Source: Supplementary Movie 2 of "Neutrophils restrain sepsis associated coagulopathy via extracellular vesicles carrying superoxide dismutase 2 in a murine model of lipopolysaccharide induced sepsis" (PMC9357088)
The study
The authors inject mice intraperitoneally with lipopolysaccharide (LPS) as a model of sepsis, and ask how circulating neutrophils affect clotting in small vessels, the endothelium and survival.

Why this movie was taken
It is the PBS-injected control (no LPS) in a set of liver blood-flow movies; the others show mice given lethal LPS after different pretreatments. Two-photon intravital imaging of the liver of a living, anaesthetised C57BL/6J mouse, 1 h after PBS. Green: FITC-dextran (70 kDa), injected into the blood to label vessels. Red: injected donor red blood cells labelled with DiD, used to follow blood flow; the authors compare the area covered by red cell trajectories with the total vessel area. Single panel. Described as real-time; methods give acquisition at 30 frames per second, but no clock is printed and the playback speed of this file is not stated. It is also not stated whether red is shown instant by instant or as accumulated tracks. Scale bar 100 µm.

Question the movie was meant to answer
How do labelled red blood cells move through the liver vessels, and how much of the vessel network do they pass through?

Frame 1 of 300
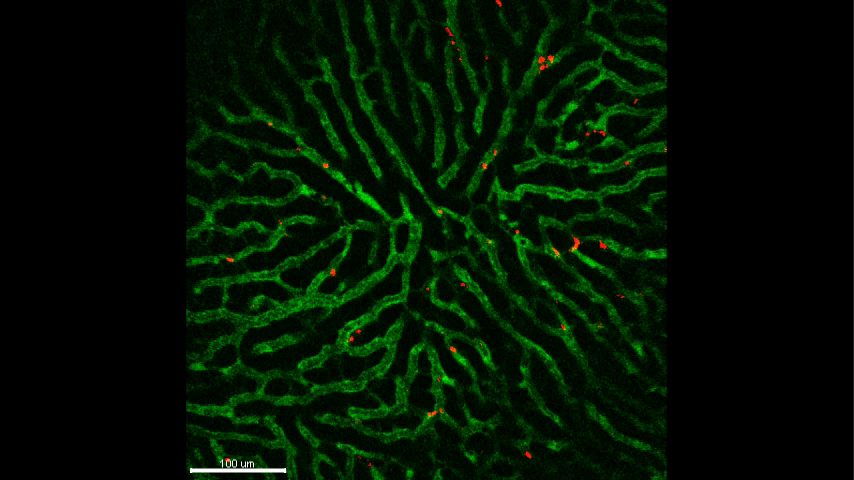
This is the liver's microcirculation in a living mouse. Portal and arterial blood enters the sinusoids, narrow channels between hepatocyte plates, and drains to central veins. Their fenestrated endothelium brings plasma close to hepatocytes, while resident Kupffer cells sample the passing blood and can take up damaged red cells. FITC-dextran marks the plasma, so the unlabelled strips between channels are mostly hepatocyte plates. Here the sinusoids meet at a hub and cross-connect, especially toward the periphery. The hub could be a portal inlet or the drainage region around a central vein lying out of the focal plane. Shape alone cannot decide between them: red cells moving away from it would mean an inlet, red cells moving toward it a drain, and a still frame shows neither.

DiD marks only the injected donor red cells, a sparse sample of all those circulating. The movie asks where these cells travel in a PBS-injected animal, giving a baseline for the LPS mice, in which clotting could close off routes.

One hour after PBS, dextran fills a largely continuous network; channels that fade or end abruptly may simply leave the optical section. DiD signal is scattered through many branches around the hub, mostly as single spots, so donor cells have reached widely separated channels. A few irregular clusters could be cells passing together, arrested cells or cells held by Kupffer cells; later frames must show which ones move.

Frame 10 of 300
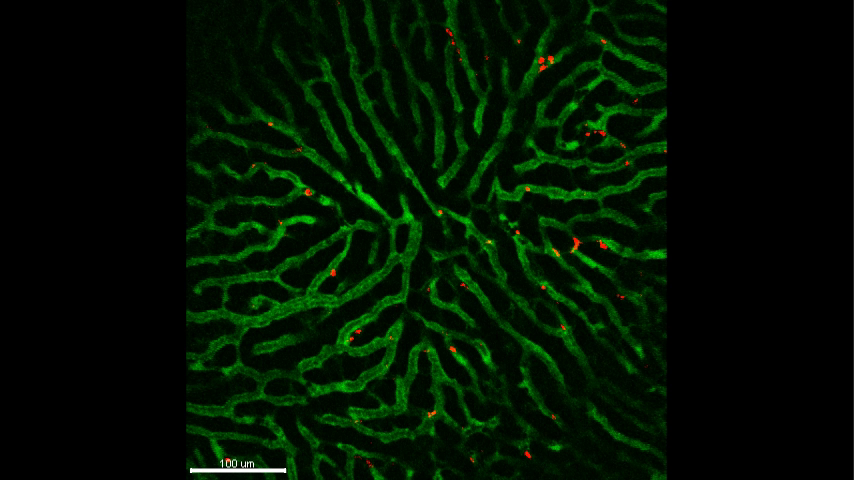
Flow is carrying donor red cells through the sinusoids while a second set of DiD-labelled cells or remnants stays put. Transient cells appear in many branches and soon leave: the pair in a branch above the hub is gone, and new cells occupy channels on several sides. DiD is therefore shown instant by instant, so perfused routes must be added up over time. Positions change too much between views to match individual cells, leaving direction and speed unresolved.

The clusters noted earlier, and many single spots, hold their positions, so not all the scattered signal in frame 1 marked active flow. Adhesion or Kupffer-cell capture of injected cells could explain this; without a macrophage marker it is a guess. Dextran stays continuous past several of them, so retention need not mean blockage. In one narrow, weakly filled segment left of the hub, DiD signal lingers and shifts slightly, perhaps a cell squeezing through or successive cells pausing there.

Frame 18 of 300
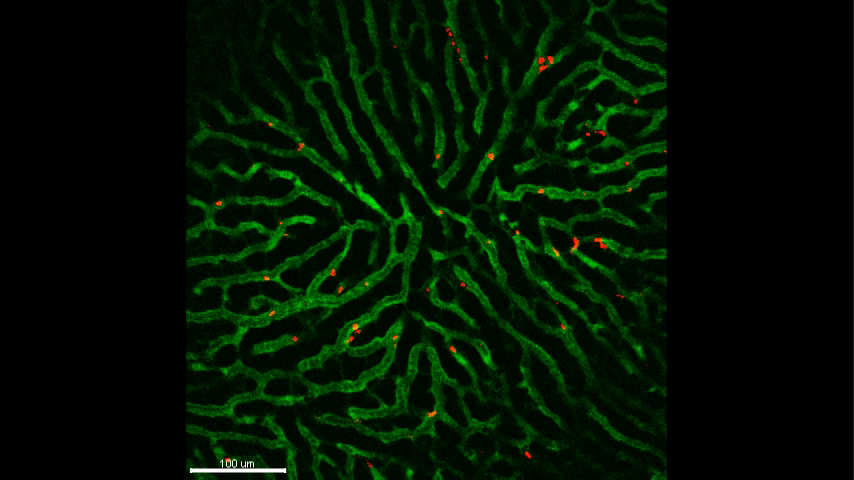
Flow here appears to run outward from the hub in at least some sinusoids. In one branch left of the hub, what is probably a single donor cell steps steadily toward the periphery, about 20 µm or a little more per frame, then is gone. DiD positions in a branch on the opposite side also suggest outward travel. This fits a portal inlet better than a central vein, though cell matching is tentative and one cell above the hub may be moving inward.

By the current frame more branches hold passing cells, especially left of the hub, consistent with random arrival of a sparse label.

The retained cells or remnants mostly stay in place. A newly arrived cell now lies beside the retained pair below and left of the hub, so red cells can still enter that channel despite the retention. Dextran filling is essentially unchanged, with no sign of routes closing.

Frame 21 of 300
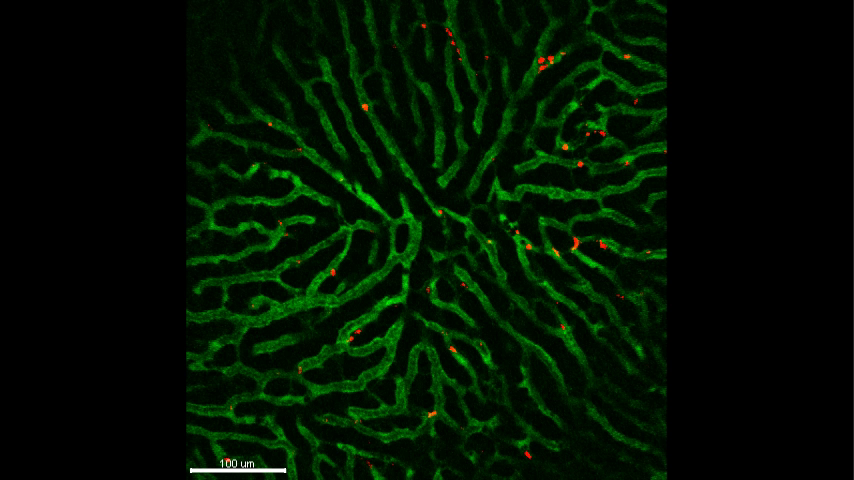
Donor red cells are streaming from the hub toward the periphery, and one now appears to pass the retained pair below and left of the hub. It advances about 15 µm per frame alongside the pair, then about 45 µm in the last step. The retained cells therefore leave that lumen open; they may slow passing cells, though a local change in channel width or pressure could do the same.

Probable outward steps of roughly 50 and 60 µm in branches right of and above the hub strengthen the portal-inlet reading. A neighbouring cell on the right barely moves while the first of these advances, so speed varies between channels, as expected where path resistances differ. These longer steps make cell matching less certain, and unknown frame timing prevents conversion to velocity.

Most retained signal persists, but the large cluster right of the hub loses an edge portion, perhaps a passing cell that overlapped it. Dextran filling remains stable.

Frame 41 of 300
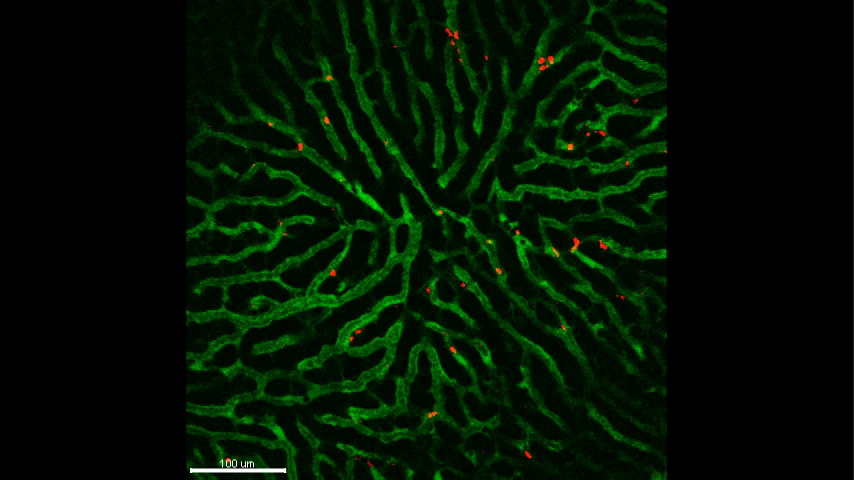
Successive donor red cells keep entering the sinusoids, so the set of routes shown to carry cells grows even though few are occupied at once. The cell to the right of the hub leaves its channel early, and another later occupies the same branch. Neighbouring branches, including two parallel sinusoids up and left of the hub, also gain cells. Left of the hub, two cells travelling close together keep their spacing while they move about 85 µm outward in one frame; such a pair is hard to mistake for other cells and favours a portal inlet.

Below and right of the hub, two cells reach the same place three frames apart, each after an outward step of about 40 µm, and the spot is empty in between. These are successive cells in an open channel, not one cell pausing. A cell in the looping channels farther right really is slow: it stays there through every frame of the interval and creeps only about 5 µm. It may sit in a low-flow segment or be loosely held by the wall or a Kupffer cell.

Most retained signal persists. DiD signal briefly enlarges at some of these sites, and a cell appears just beyond one right of the hub, consistent with continued passage. Dextran filling stays stable.

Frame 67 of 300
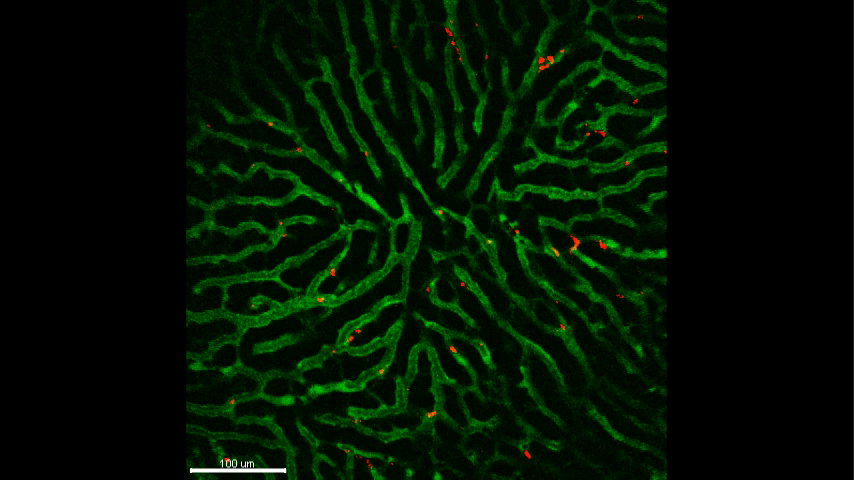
The slow donor cell in the looping channels finally leaves near the end of the interval, after holding almost still for about 40 frames in all. Sluggish flow or weak wall contact fits this better than firm capture.

Elsewhere donor cells do not linger. At the retained cell left of the hub, visitors appear in single frames and are gone by the next, so this retained cell hinders passing traffic little. Up and left of the hub, a probable outward step of about 35 µm brings another cell close to a retained spot, again favouring a portal inlet.

The network stays perfused, but one sinusoid in the lower left periphery is held up. From about frame 48 its dextran brightens on both sides of a small dark gap, and the gap keeps its place for about 20 frames. Probably an unlabelled blood cell fills the lumen there: it excludes plasma itself and holds back red cells, leaving plasma-rich blood on either side. Donor cells now lie in connected channels on both sides, though none is seen crossing the gap. This is the longest hold-up of passing blood so far.

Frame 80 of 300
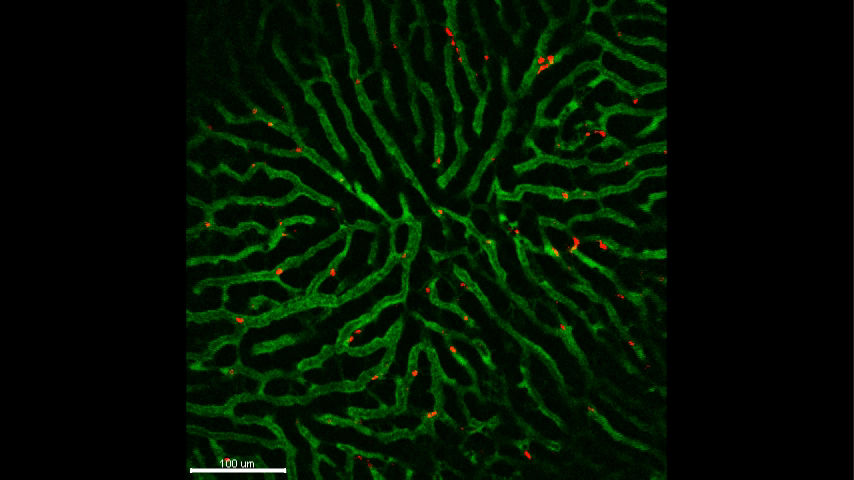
The obstruction in the lower left sinusoid is released at the start of this interval: within one or two frames the dark gap and bright flanks go and dextran becomes even. An abrupt release after a hold of about 20 frames fits an unlabelled cell, perhaps a leukocyte, that lodged and then moved on, and argues against a fixed clot. A donor cell later occupies the same sinusoid, so red cells can still enter it.

As this one clears, another forms. In a branch left of the hub, a round, cell-sized dark spot settles at a bend around frame 71 and is still there now, hardly moving, just beyond two retained DiD spots. Dextran is bright behind it, while the plasma pattern beyond it keeps changing, so some blood still gets past. Probably an unlabelled cell is lodged at the branch entrance, though its identity is not shown.

Donor cells also turn up repeatedly in the small loop of channels at the hub, and new ones now lie in two larger sinusoids to its left. They add to the perfused routes. Most retained cells stay put, including one left of the hub, while traffic continues in neighbouring channels.

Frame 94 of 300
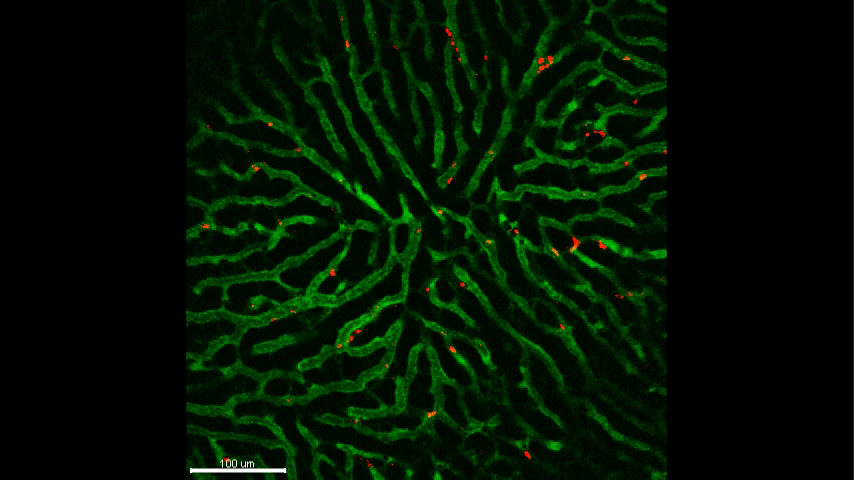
Flow keeps renewing the donor cells, and repeated use of the same sinusoids becomes clear. In the long sinusoid running right from the hub, a donor cell leaves by the next view, and others later occupy its outer stretch; the branch just above also carries cells at several separate moments. Long empty intervals between them fit a sparse label in an open channel, so a sinusoid without DiD at one instant is not necessarily unperfused.

A short sinusoid in the lower left that looks isolated holds donor cells in three of these views, then empties. It must connect above or below the focal plane, supporting the reading that abrupt ends are cut by the optical section. A cell also reappears beside the retained pair below and left of the hub.

The dark cell at the bend left of the hub stays lodged throughout, and the retained DiD spot just upstream of it comes loose and is gone by the last view. Plasma beyond still fluctuates, so the branch is narrowed and not yet shut. Dextran just beyond some retained cells right of the hub is bright but strikingly steady, without the flicker that passing cells cause in neighbouring sinusoids. Plasma fills that stretch, but flow through it is not shown and may be very slow.

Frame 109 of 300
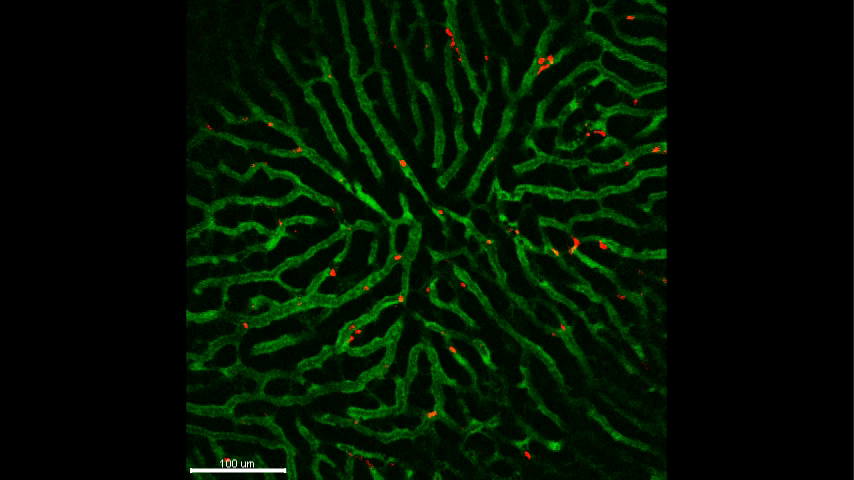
Donor red cells reach the retained pair below and left of the hub again, and this time one is held there. The earlier neighbour is gone partway through; a new cell appears alongside near frame 104 and keeps nearly the same position afterwards. This supports the idea that retained cells slow traffic at this spot, though whether the newcomer is pausing or has adhered is still open.

Just before it arrives, dextran brightens for a short while in the same branch, below a dark break near its hub end, then returns to even filling. Probably an unlabelled cell, perhaps a leukocyte, briefly held back red cells at the entrance, leaving plasma-rich blood beyond.

The cell lodged at the bend left of the hub now gives way, after about 35 frames. It slips into the branch within a few frames, and bright plasma fills the space behind it. The dark break therefore lies farther along, so the obstacle has moved inward along the branch without clearing it.

By the current frame, donor cells occupy both main sinusoids leaving the small hub loop, where cells sat a frame earlier, consistent with outward distribution. In the looping channels far to the upper right, dextran becomes dimmer and patchier; denser red cell packing or a small focal shift could explain it.

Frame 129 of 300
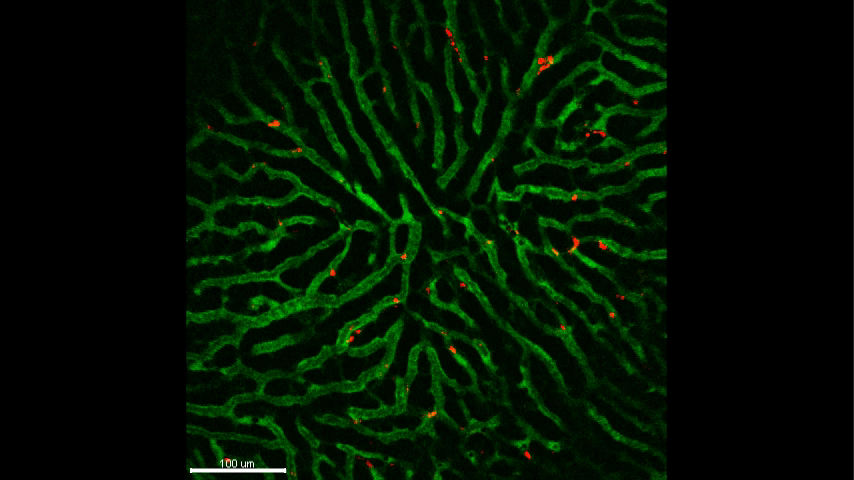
Blood in one sinusoid of this control liver has almost stopped. In the branch left of the hub entered by the dark cell, the dextran pattern, which changed from frame to frame before, now freezes: dark and bright bands keep their order and creep only about 4 µm outward over the whole interval. In a broad sinusoid nearby, two cells travelling together move about 90 µm outward in a single frame. Probably the lodged cell holds up a column of plasma and unlabelled red cells behind and ahead of it, although its identity, and whether any clot is present, are not shown.

The cell held beside the retained pair below and left of the hub also stays almost still. That now favours adhesion or trapping over a short pause, though Kupffer-cell capture cannot be shown. Dextran still fills and changes in the channel around the group, so it remains open.

Other delays are brief. A second donor cell appears beside the retained cell left of the hub while dextran beyond it turns bright and broken; soon the visitor is gone and filling evens out, as if a passing cluster had held back red cells. The looping channels far to the upper right regain fuller dextran. The short, isolated-looking sinusoid carries a cell again, and several cells appear in file in a sinusoid right of the hub.

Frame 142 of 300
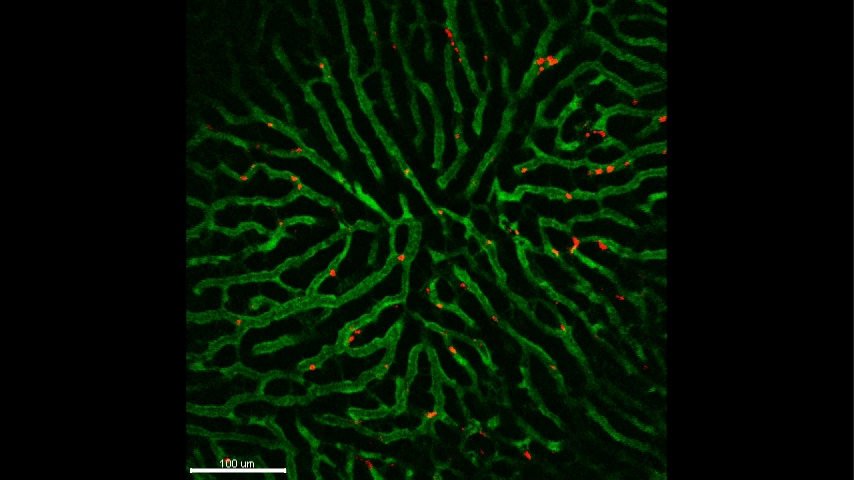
Labelled red cells arrive in quick succession in one sinusoid right of the hub, the one above the long channel. Cells at its inner end advance about 60 to 80 µm outward in a single frame, and another then appears at the same inner position, so a cell that seems to linger there is mostly a series of newcomers. By the current frame three donor cells are spread along the channel beside a retained spot. With each cell moving this fast, the bunching means several labelled cells arriving together, not a local slowdown.

In a branch below, a probable outward step of about 65 µm again favours a portal inlet. In the long channel between them, DiD next appears closer to the hub, more likely a following cell than backflow.

The large retained cluster at the upper right changes outline and keeps the new shape for several frames, so some of its cells are probably loosely held or newly added. Nearby, dextran brightens in the outer arc and then evens out, as plasma-rich blood passes. The group below and left of the hub persists in a channel that stays filled. The blocked branch left of the hub remains nearly still, its bands creeping by only about 1 µm.

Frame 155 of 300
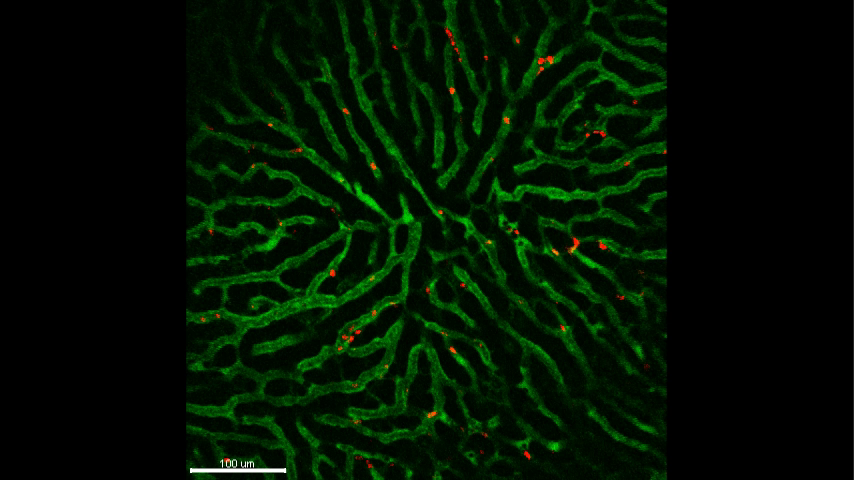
The bunching right of the hub clears within a frame or two: the donor cells gathered in the sinusoid move on outward and are gone, while the retained spot beside them stays. That confirms several labelled cells arriving together and not a lasting obstruction. The sinusoid leading toward the large upper-right cluster also carries cells at separate moments, so it remains open.

The cluster briefly enlarges, then loses part of its far side and stays smaller, supporting loose attachment of some cells.

In the looping channels nearby, dextran is bright until a donor cell appears in the inner loop, then becomes dim and beaded. Probably plasma-rich blood gives way to blood packed with unlabelled red cells, which exclude dextran; a small focal shift remains possible.

In the broad left-hand sinusoid fed by the small hub loop, two cells one behind the other both move outward in one frame, by about 60 and 50 µm, which favours a portal inlet. The blocked branch beside it stays almost still, its column creeping about 1 µm, so brisk flow and near-arrest lie within a few cell widths of each other. In the current frame, several donor cells surround the retained group below and left of the hub; whether they will pass or be held is unclear.

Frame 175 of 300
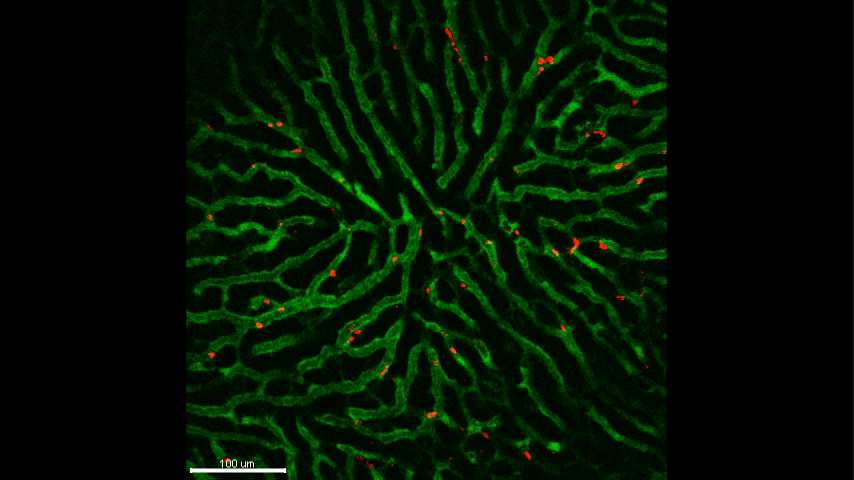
Most of the extra donor cells around the retained group below and left of the hub pass on within a couple of frames, leaving the pair and the cell held beside it. The channel therefore still carries traffic. Retention grows all the same: from about frame 165 another small DiD spot appears at the group and stays.

Traffic is brisk in other sinusoids. In the long channel right of the hub, a donor cell moves about 70 µm outward in one frame and others lie farther out; by the current frame these positions are empty and a later cell occupies the outer stretch. Several cells now also line the small hub loop and the broad left-hand sinusoid it feeds, consistent with a burst of labelled cells entering from the hub. Above the hub, DiD appears slightly nearer the hub a few frames after an earlier sighting, but the place is empty in between, so this is another cell following and no sign of reversal.

In the upper-right loops, dextran recovers unevenly, some segments staying dim, which suggests changing red-cell density or slow flow there. The blocked branch left of the hub is still nearly motionless and its central stretch is darker in dextran than before the block, so plasma there is not being renewed normally.

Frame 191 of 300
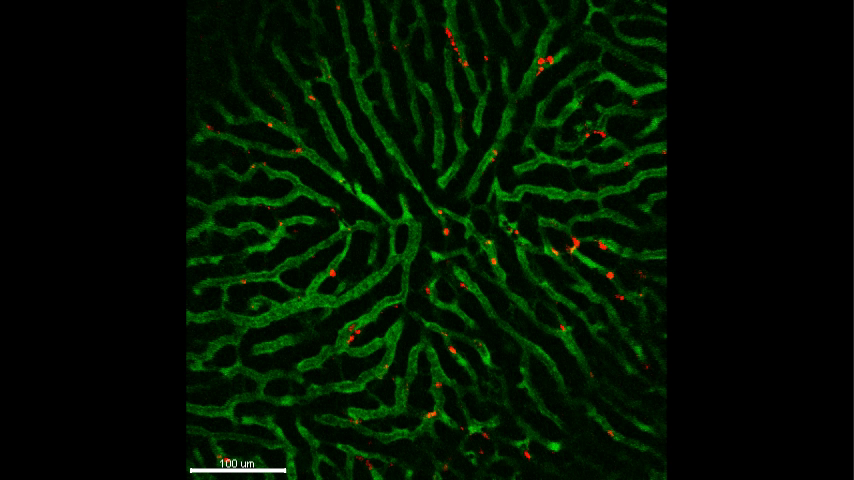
The burst of donor cells leaves the small hub loop and the broad left-hand sinusoid, which is empty of DiD by the current frame, so it was a passing group and not a build-up. New cells enter other routes: in the long channel right of the hub, one makes a probable outward step of about 40 µm, and below and right of the hub another moves a similar distance outward. Both favour a portal inlet, though matching of single cells remains tentative.

In the outer stretch of the long channel, the cell that had just arrived is gone in the next frame, and a different one reaches the same place two frames later. The outer stretch is therefore an open route used in quick succession.

A donor cell now lies at the far end of the dextran-bright segment beyond the retained cluster right of the hub. It may have come past the cluster or through a side connection. At the upper left, one of two paired cells leaves while its neighbour stays. The group below and left of the hub persists in a channel that other cells still pass.

The blocked branch left of the hub has not recovered. Its column creeps about 4 µm outward, faster than before but still far slower than the flow around it, so one control sinusoid has been nearly static for about 80 frames.

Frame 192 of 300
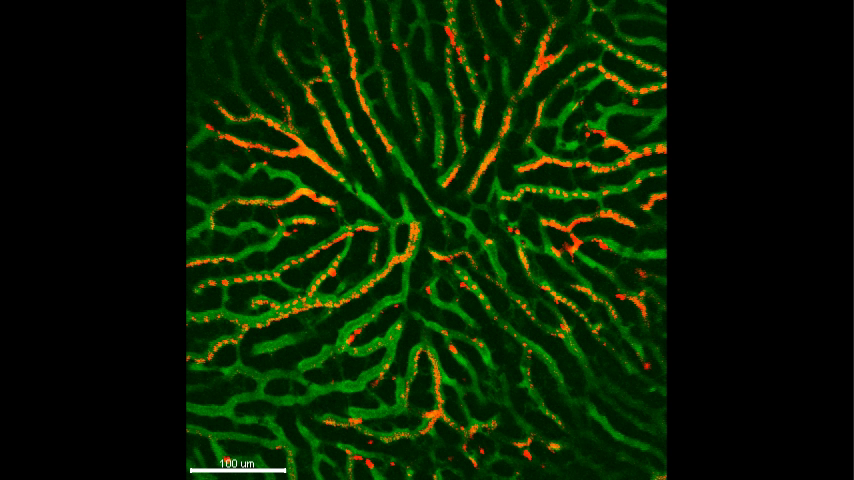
Donor red cells use a much larger share of the sinusoidal network than any instant showed. This jump is not a sudden surge: DiD now forms beaded trails and dextran looks smoother, so the movie has switched to accumulated tracks. The trails contain nearly every donor cell seen in about the first 12 frames but not those seen later, so this is a tally of the opening moments. Even so, they already mark roughly two fifths of the network's length.

Trails follow sinusoids on every side of the hub, so red-cell flow is widespread in this PBS control. In the long channel right of the hub, beads lie mostly 7 to 11 µm apart, whereas cells there moved about 70 µm between frames of the moving part. The moving part therefore probably showed only about one in eight of the images recorded. If those were taken at the stated 30 per second, the beads mean about 0.2 to 0.35 mm/s, close to the 0.39 mm/s reported for rat sinusoids before sepsis (PMC1550823). Trails alone do not reveal direction.

Some dextran-filled channels lack trails, including the short isolated-looking sinusoid in which cells appeared only later, so an unmarked channel need not be blocked. Compact spots persist at several retention sites, while trails run through neighbouring channels.

